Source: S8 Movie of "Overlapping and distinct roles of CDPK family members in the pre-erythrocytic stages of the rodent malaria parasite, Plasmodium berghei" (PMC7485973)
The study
The authors tag single CDPKs with an auxin-induced degron (AID-HA) in parasites that express the auxin receptor OsTIR1. Adding auxin (IAA) is meant to send the tagged kinase for degradation. They then test sporozoites, the stage taken from mosquito salivary glands, and the later liver stages.

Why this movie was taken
It belongs to the motility assay. The sporozoites carry AID-tagged CDPK5 and were kept with IAA (500 µM) for 90 min at room temperature; a separate movie shows the vehicle control. Green is GFP, expressed as a fluorescent marker by the parasite line; it shows the sporozoites and does not report kinase level or calcium. Sporozoites were spun onto an optical-bottom 96-well plate and filmed at 37°C on a laser scanning confocal microscope with a 20x objective. Single panel, 90 frames at 1 per second, about 90 s. No clock or scale bar is visible in the frames supplied; scale not known.

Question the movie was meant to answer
How do individual sporozoites behave on the surface after IAA treatment, and does each one move, and in what way?

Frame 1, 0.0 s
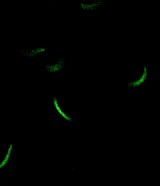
Six salivary-gland sporozoites of *P. berghei* lie on or near the well bottom, each a single slender cell filled with GFP. Their crescent shape comes from a cortex of subpellicular microtubules and inner membrane complex, and this built-in curvature is why gliding sporozoites usually travel in circles on flat surfaces. From other work, calcium signalling prompts micronemes at the apical end to release adhesins such as TRAP. Myosin A beneath the plasma membrane then drives actin filaments linked to those adhesins rearward, pushing the cell forward without changing its shape. CDPKs help couple calcium to such steps. CDPK5 is best known for its role in the exit of blood-stage *P. falciparum* from red cells, so the test here is whether sporozoites still glide after IAA treatment meant to deplete it. GFP marks the cells but cannot show that the kinase is gone.

The cells have kept their normal crescent form. Three or so are crisp along most of their length, consistent with lying flat against the surface. The others are dim and blurred, and one fades from a brighter end, so they are probably tilted or partly raised out of the focal plane. One frame cannot reveal gliding, or which end is apical.

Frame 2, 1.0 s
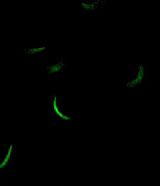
The sporozoites are loosely held rather than clearly gliding: over this second several change pose, but none advances along its own crescent as a motor-driven glider would. The central cell now shows a deeper curve while its ends stay almost in place. Its microtubule-braced cortex is fairly stiff, so it probably rolled about its long axis and brought its built-in bend into the imaging plane, though some flexing is possible.

The cell farthest to its right shifts sideways, toward its concave side, and becomes dimmer and broader. It is probably lifting or tilting away from the surface, so my earlier reading that it might lie flat and well attached was too generous. The upper-left cell sharpens as more of it enters focus, while the lower-left cell barely changes.

Such movements could come from active waving at partial adhesions or from passive drift and rocking. One second cannot separate these or be attributed to CDPK5 loss.

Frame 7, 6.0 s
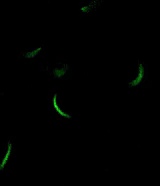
None of the six sporozoites glides over these five seconds; they rock and tilt in place. From other work, a *Plasmodium* sporozoite gliding at 1-2 µm/s would cover roughly half to a full body length in this time, but here the cell ends only shift back and forth.

The lower-left cell's free end swings outward as its curve deepens, then the cell looks straighter by 6 s. This fits a fairly rigid crescent rolling about its long axis, though bending is not excluded. The central cell keeps its curve and place, so it may be held along much of its length. Its blurred neighbour shortens into a compact patch, probably tipping more upright. The right-hand cell wavers and regains some signal, so my suggestion that it was lifting away looks wrong.

The reversible, unsynchronised shifts argue against whole-stage drift. They suit thermal or fluid jostling of loosely attached cells, but weak waving remains possible. Without the control, the lack of gliding cannot be pinned on CDPK5.

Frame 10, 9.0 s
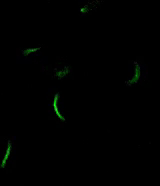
The sporozoites still do not glide; they keep pivoting and rolling in place. The central cell swings its lower end inward by roughly a quarter of its length between 6 and 8 s, in two similar steps, while its upper part barely moves and its upper tip goes soft. The curve also looks shallower. A glider's two ends would follow one another along the crescent, so this cell is probably turning about a contact in its upper half while rolling partly out of plane. It is therefore less firmly held than I suggested at 6 s.

The right-hand cell holds position until 8 s, then shifts sideways toward its concave side and dims. The myosin A motor normally drives a sporozoite along its length, so this looks more like slipping or tilting on a weak attachment. The lower-left cell alternates between more and less curved, and the upper-left cell reorients about its narrow end.

Probably adhesion is patchy, with passive jostling, though active waving remains possible. Neither can be tied to CDPK5 loss without the control.

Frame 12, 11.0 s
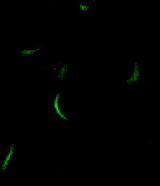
The sporozoites still do not glide, but two shift as whole bodies, so their hold on the surface is weak. The central cell looks shorter and straighter at 10 s, then its deep curve returns, as expected of a stiff crescent rolling out of plane and back. By 11 s both its ends sit about a body width toward its concave side. That counts against the fixed upper contact I proposed at 9 s.

The lower-left cell moves by roughly a tenth of its length, lower end first and upper end a second later. The shift is about as much sideways as lengthwise, and the cell softens in focus. Myosin A-driven gliding should mainly follow the long axis, so slipping or lifting is more likely, though a brief, weak push is possible.

The blurred cell above the central one turns steadily, by about 45°, without travelling. It is probably tilted and swivelling on a small contact or loose in the medium; two seconds cannot separate active turning from passive rotation. The right-hand cell only rocks, so stage drift is unlikely.

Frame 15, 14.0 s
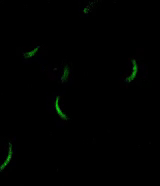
The sporozoites still fail to glide; they keep rolling and tilting on weak contacts. The lower-left cell flips from straight to curved, then to straighter and softer, then curved again, while its ends stay within about a body width. Such quick reversals fit a stiff, microtubule-braced crescent rolling back and forth about its long axis better than a motor stroke, though active flexing is not excluded.

The right-hand cell sharpens along its whole crescent by 14 s, probably because it has settled closer to flat; its small shift is no evidence of gliding. The central cell does the opposite: its upper end draws in slightly and its lower end blurs, suggesting a tilt.

The upper-left cell turns by about 20-25°, mostly between 12 and 13 s. Both its ends move in opposite directions, so my earlier pivot about its narrow end does not hold here. The blurred cell's steady turn has stopped, with a sideways wobble instead, which favours passive rotation over sustained active turning.

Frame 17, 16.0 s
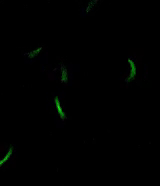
The sporozoites still do not glide, and the central cell gives the clearest case yet of rolling on a loose contact. Its deep curve nearly vanishes between 14 and 15 s and stays that way at 16 s, while both ends remain within about a body width. Its middle is now brighter than its softer ends, as expected if a rigid crescent has turned its bend toward or away from the surface.

The right-hand cell swings its upper end toward its concave side from 15 to 16 s as its lower end blurs. It is probably pivoting near that end, so the flatter pose at 14 s did not bring firm hold. The blurred cell resumes turning, by roughly 20° in the same direction as at 9-11 s. Its stop at 14 s was only a pause, which weakens my argument there against sustained turning; a loosely held cell could do this passively or actively.

The lower-left cell reorients, but its lower end now leaves the field, so lengthwise movement cannot be measured. The upper-left cell shifts slightly toward its narrow end while dimming; a brief weak push is possible, though tilting explains it equally well. CDPK5 loss remains untested without the control.

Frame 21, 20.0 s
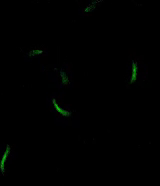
The sporozoites still do not glide, and the lower-left cell now gives the best evidence for rolling. Its bend faces one way at 16 s, vanishes at 17 s, stays almost straight at 18 s, then points to the opposite side by 20 s. A microtubule-braced crescent that turns over about its long axis would do this, whereas bending would have to reverse the built-in curve, so I now think bending less likely. The cell also turns by about 20°, bringing its lower end back into view.

The central cell swings by about 30° between 16 and 17 s, its ends moving in opposite directions around a nearly stationary middle. It then straightens and regains a moderate curve by 19-20 s. That is turning and rolling, not sustained travel driven along its length by myosin A.

The blurred cell keeps turning the same way, making almost a quarter turn since 9 s, and has also drifted about half a body length from its first position. It is probably the least firmly attached cell.

The right-hand cell loses its curve by 18 s and stays straighter, so the swing I described at 16 s was probably partly a roll. Passive jostling on weak contacts remains most likely, with active waving possible.

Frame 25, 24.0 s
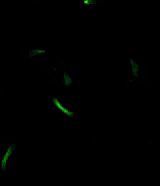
The sporozoites mostly keep rolling and tilting on weak contacts, and none shows clear gliding. The central cell's bend is lost by 22-23 s and partly returns by 24 s on the same side, while its upper end moves little and its lower end shifts and refocuses. A stiff crescent rocking on a contact near that upper end would do this. The lower-left cell alternates between straight and curved, but its bend always faces the side it turned to by 20 s. It therefore rocks about its new face and has not rolled back, so that turnover was neither a steady spin nor a passing flicker.

The right-hand cell dims sharply between 21 and 22 s and turns by about 20°, so it is probably lifting or tipping out of the focal plane.

The topmost cell differs: its visible end moves steadily in one direction by about a third of a body length, slowing by 24 s. Much of the cell lies outside the field, so gliding, drift and turning cannot be separated.

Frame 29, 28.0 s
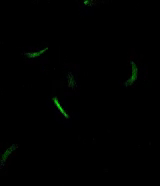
The sporozoites still rock and roll on weak contacts without sustained gliding, and two of them return to a flatter pose. The right-hand cell shows its whole curved body again by 26 s and keeps it, so its dimming at 24 s was a reversible tilt, not detachment. The upper-left cell lengthens from both ends and reveals its crescent, as a cell settling into the focal plane would; a glider would advance at one end and follow at the other.

The central cell slips by about a sixth of its length, partly sideways, until 26 s. It then turns by about 15° as its upper end returns to its starting place. A quick reversal does not itself exclude the motor, because sporozoites can slide back and forth over a single adhesion, called patch gliding (PMC8557484). Such sliding should follow the crescent, whereas this slip is partly sideways, so a loose, flexible tether near the upper end is likelier. The lower-left cell straightens, curves again, then dims, probably lifting.

The topmost cell's visible end now stays put, so its earlier run was not sustained, though a brief glide or attachment slip remains possible.

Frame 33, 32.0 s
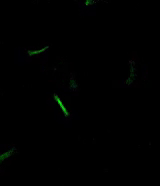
The sporozoites still only roll and tilt on weak contacts, and none glides. The central cell is almost straight at 28 s, clearly curved by 29-30 s on the same side as before though less than at the start, then straight again by 32 s, while its ends move little. A stiff, microtubule-braced crescent rocking about its long axis would do this without any motor-driven travel.

The right-hand cell fades by 30 s and stays dim and straighter, so the flatter pose I described at 28 s did not last; it is probably lifting or tipping again. The lower-left cell turns by about 25°, mostly between 30 and 31 s, with one end leaving the field. The blurred cell shrinks to a compact patch, probably tipping upright; it now lies about a full body length from where it began.

The upper-left cell keeps its narrow end almost fixed as its other end sharpens and draws in slightly, suggesting a steadier contact near the narrow end. The topmost cell's visible end merely wobbles, which weakens the case for a glide at 20-24 s.

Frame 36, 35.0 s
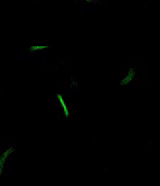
The sporozoites still do not glide, and the central cell now rolls right over for a moment. At 33 s it bows clearly to the side opposite its usual bend, and a second later it is nearly straight with its ends barely displaced. Its microtubule-braced curvature should not invert, so turning over about the long axis fits better than bending. It then turns by about 10-15°, mainly through its upper end, so the hold near that end is loose at best.

The upper-left cell swings its broader end by about 10-15° while its narrow end stays fixed, strengthening the case for a contact there. The lower-left cell swings back by about 25-30°, undoing its earlier turn, as a tethered cell being jostled might; active waving remains possible.

The right-hand cell brightens and shortens as its upper end draws in and its lower end shifts outward. A brief push is possible, but tilting better explains the shortening. The blurred cell almost disappears by 33 s, probably out of focus, and the topmost cell's visible end nearly vanishes at 35 s, either by tilting or leaving the field.

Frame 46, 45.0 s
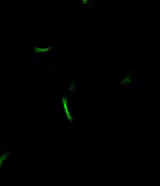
The sporozoites still show no sustained glide, but their weak contacts let some creep sideways as they roll. The central cell bows to its usual side by 37-38 s, straightens by 40 s, bows clearly to the opposite side at 41 s, and is back to a shallow usual bend by 45 s. This repeats the brief turnover at 33 s, as a stiff crescent rocking widely about its long axis would. Both its ends finish about a quarter of a body length away, partly sideways. Myosin A-driven gliding at 1-2 µm/s would normally cover about a body length or more in 10 s, so slipping is likelier.

The upper-left cell's slight bend changes sides, suggesting a roll, while its narrow end moves by up to a fifth of a body length; the contact I placed there at 35 s is therefore not fixed. Several cells share a small downward shift, but a fixed speck of debris lying between the upper-left and central cells does not move, so the stage is still. Gentle flow may contribute.

The right-hand cell shrinks and dims after 43 s, probably tipping. The lower-left cell nearly vanishes at 43 s and reappears by 45 s, and the topmost cell's visible end also returns, so its loss at 35 s was reversible.

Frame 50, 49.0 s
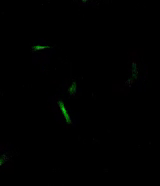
The sporozoites still roll and swing on weak contacts, with no sustained glide. The central cell turns by about 20° between 45 and 48 s, mostly because its upper end swings out while its lower end moves much less, then recovers over half of that turn by 49 s. Its shallow bend is gone by 46 s and stays hidden, so the stiff crescent has probably rolled edge-on. A contact nearer the lower end would explain this swing, unlike the upper hold I inferred at 24-28 s. Its contact therefore probably shifts, or is too loose to act as a pivot.

The right-hand cell nearly vanishes at 46-47 s, then reappears as a longer, faint profile, supporting my view that its compact patch at 45 s was a tipped cell. The upper-left cell loses its bend and shifts slightly upward while the central cell shifts down, so shared flow or stage drift cannot explain both. Local jostling remains likeliest, though weak active waving is possible.

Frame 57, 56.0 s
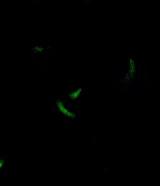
The sporozoites still do not glide; they swing and tilt about one-sided contacts. The central cell turns by about 20-25°, mostly by 52 s, as its lower end moves about a third of a body length while its upper end stays almost in place. Its bend then reappears at 55-56 s, so the stiff crescent has probably rolled back into the imaging plane. This favours a hold near the upper end again, unlike the lower contact I suggested at 49 s.

The upper-left cell holds its broad end nearly still while its narrow end swings by roughly 50-60° up to 54 s, and its profile shortens and fades. It is probably tipping on a contact near the broad end, whereas at 35 s the narrow end was the steadier one.

The blurred cell sharpens and shows a tapered tip as it rotates opposite to the central cell, which rules out shared stage rotation. Loose tethering with jostling remains likely, but one-ended swings like these would also fit active waving.

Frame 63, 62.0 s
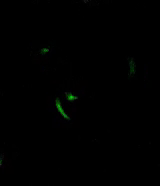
The sporozoites still do not glide; they swing and tip on weak contacts. The central cell reverses its earlier turn by about 20°, nearly all within the first second. Its lower end swings back by about a fifth of a body length and its upper end moves the other way by somewhat less, so the cell turns about a point along its body and not about a firm hold at the upper end. Its bend deepens by 58-59 s and becomes shallower by 62 s, as a stiff crescent rolling on a loose contact would show.

The upper-left cell, still foreshortened into a compact patch, creeps steadily in one direction from about 58 s, by roughly a quarter of the central cell's length. The contact I placed near its broad end is therefore not fixed. No other cell shares this path, so stage drift is unlikely, but slipping, tipping and a slow push cannot be separated without its whole outline.

The blurred cell's tapered tip swings mostly in the last second, well after the central cell turned, so the two are not turning together. The right-hand cell dims and wavers, probably tilted. Passive jostling remains likeliest, though active waving is possible.

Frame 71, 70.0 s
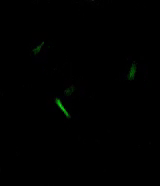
The sporozoites still do not glide; they roll, swing and tip on weak contacts. The recording repeats its 62 and 63 s images at 64 and 65 s, so nothing new about the cells appears until 66 s. The central cell keeps a moderate bend on the usual side to 68 s, then loses it almost entirely by 70 s, while both ends stay within about a fifth of a body length. The stiff crescent has probably rolled edge-on without motor-driven travel.

The blurred cell has swung its tapered tip by 66 s, holds there at 67 s, then shortens and fades, probably tipping or lifting. A one-ended swing followed by a pause could be active waving or a jostled tether.

The upper-left cell's compact patch swings round by about 60° by 67 s, lengthens into a tapered profile by 69 s, then turns back by about 25° as its broad end swings. It is tipping back toward the focal plane, so at least part of its creep at 58-62 s was probably tilting.

The lower-left cell, already at the field edge, is gone by 66 s and stays missing; it may have left the field or lifted out of focus.

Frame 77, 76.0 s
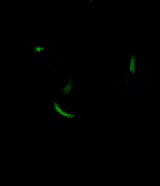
The sporozoites still show no sustained glide, but two make short lengthwise shifts, the motion most expected of the myosin A motor. The right-hand cell moves along its long axis by about a fifth of a body length between 73 and 75 s, then slows by 76 s. Both ends shift alike, so tipping alone does not explain it. If the frames are one second apart, the pace is close to the known 1-2 µm/s (PMC12884444). It may be a brief push or a slip on a loose contact.

The central cell regains its usual bend from 73 s, then deepens it and turns by about 15° between 74 and 75 s. Both ends shift the same way around the crescent by about a fifth of a body length, then pause. A short slide along the arc is possible, though rolling and turning explain it as well.

The blurred cell lengthens in that same second, so a local fluid disturbance could have jostled all three; their differing directions argue against stage drift. The upper-left cell turns by about 40° and shortens, probably tipping more upright.

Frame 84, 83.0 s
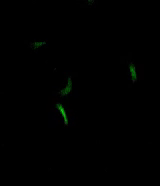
The sporozoites still do not glide, and the central cell rolls right over again on a loose hold. Its deep bend flattens by 80-81 s and a shallow bend faces the opposite way by 83 s, the third such turnover after 33 and 41 s. Its microtubule-braced curvature should not invert, so turning over about the long axis fits better than bending. From 80 s its lower end also swings steadily, turning the cell by about 15°, while its upper end moves about half as far. The arc slide I considered at 76 s is partly undone a second later, so it did not become a glide.

The right-hand cell stays put until 78 s, fades to a faint arc by 81 s, then returns compact at 83 s about a third of a body length back, where it stood at 70 s. Its lengthwise shift is therefore fully reversed. A tilt or slip would do this, but so would patch gliding, in which a sporozoite slides back and forth over one adhesion (PMC8557484).

The blurred cell shows its crescent more fully, and the upper-left cell lengthens as it dims; both are probably tilting. Active waving remains possible.

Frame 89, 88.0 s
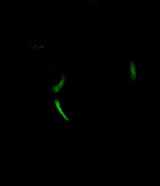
The sporozoites still do not glide, and the central cell's rollover again proves reversible, as at 33 and 41 s. Its opposite-facing bend is gone by 84 s, the cell stays almost straight to 86 s, and a clear bend returns on the usual side by 88 s. A stiff, microtubule-braced crescent rolling back about its long axis would pass edge-on like this. The turnover at 83 s was therefore part of wide rocking, not sustained spinning. Its ends shift by no more than about a fifth of a body length and it turns little overall, so little of this is travel.

The blurred cell slips sideways toward its concave side by about a quarter to a third of a body length, mostly between 85 and 86 s. The central cell does not share that jump, which argues against stage drift; a loose contact giving way is likelier than a myosin A-driven push along the axis.

The upper-left cell fades almost in place, probably tilting out of focus, while the right-hand cell only rocks. Active rocking remains possible, and without the control none of this can be tied to CDPK5 loss.

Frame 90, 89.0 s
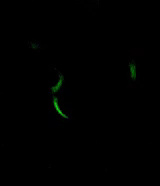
The sporozoites end the recording still rocking on weak contacts, without gliding. The central cell deepens its bend on the usual side, so its stiff crescent has probably rolled further into the imaging plane, continuing the return seen at 88 s. Both its ends also shift about a body width toward the upper end. A short slide along the arc is possible, but one second of movement this small cannot show that myosin A drove it.

The blurred cell keeps its crescent and moves only slightly, so its jump at 85-86 s was not the start of a run. The right-hand cell stays in place as its upper end fades, and the upper-left cell shrinks to a faint patch; both are probably tilting.

Over the recording, no cell shows sustained circular gliding, although brief pushes, patch gliding or active waving remain possible. In the study's vehicle movie of the same tagged line, a sporozoite circles throughout, so these cells do differ from an untreated glider. Poor attachment, incomplete activation or CDPK5 loss could each explain this, and one field of each cannot choose between them.

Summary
A sporozoite glides when calcium-prompted secretion puts adhesins on its surface and myosin A, acting through actin filaments, pulls them rearward. On flat surfaces, its microtubule-braced curve usually turns that push into circles. Here six GFP-filled sporozoites keep normal crescent forms but rock, tilt and swing instead. The central cell repeatedly hides and shows its bend (14-20, 28-32, 69-75 s). The bend briefly faces the other way at 33, 41 and 83 s before returning, as expected if a stiff crescent rolls about its long axis. It ends about a tenth of a body length from its start, so it is probably loosely tethered. The blurred cell turns by almost 90° from 9 to 20 s, wanders about a body length by 32 s, moves on by 62 s, then partly returns by 89 s; it is probably barely attached. The right-hand cell shifts lengthwise at 73-75 s but is back by 83 s. The lower-left cell turns over at about 19 s, then is missing from 66 s; the topmost cell is absent at 89 s, through tilting, lifting or leaving the field. Debris stays fixed, so the stage did not drift.

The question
The movie answers the question partly. All six sporozoites move, but none shows sustained circular gliding. The central cell at 0, 14, 32, 62 and 89 s shows this best: its pose changes while its place hardly does. The right-hand and upper-left cells tilt and creep without sustained travel, and the blurred cell wanders with reversals. The lower-left and topmost cells are too often cut off to classify firmly. Active waving cannot be separated from passive jostling.

The controls show that the assay supports gliding: one vehicle-treated sporozoite of this line circles throughout, and so does one OsTIR1 parental sporozoite given IAA, so IAA alone does not stop gliding. This makes CDPK5 loss a fair suspect, but not a proven one: GFP does not report the kinase, each movie is one chosen field, and poor attachment could look the same. In both control movies the glider advances about a body length per frame, far above the known 1-2 µm/s (PMC12884444) if frames are 1 s apart. The labelled times may therefore be too short, which would make the lack of gliding here more telling and the rocking slower.

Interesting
The central cell rolls widely yet stays in place, while the blurred cell wanders. Adhesion may therefore range from a flexible tether to almost none, perhaps through differing adhesin secretion. I am moderately sure of the contrast but not of its cause. Reflection interference imaging with surface TRAP staining, alongside immobilised and killed cells, would test it.

The central cell's bend mostly faces one side, turning over only briefly at 33, 41 and 83 s, whereas the lower-left cell turned over once at about 19 s and kept its new side while it could be judged. A biased contact could come from the sporozoite's known chirality (PMC12884444), or simply from where it is tethered. Confidence is low with two cells. Fast three-dimensional imaging of many cells with a marked apical end would help.

The right-hand cell's shift at 73-75 s moves both ends at a plausible gliding pace, then is undone by 83 s. It could be a slip or tilt, or patch gliding, in which a sporozoite slides back and forth over one adhesion (PMC8557484); confidence is low. If motor-driven, such shifts should vanish with cytochalasin D. Counting them with IAA, with vehicle, and in the parental OsTIR1 line given IAA would show any link to CDPK5.

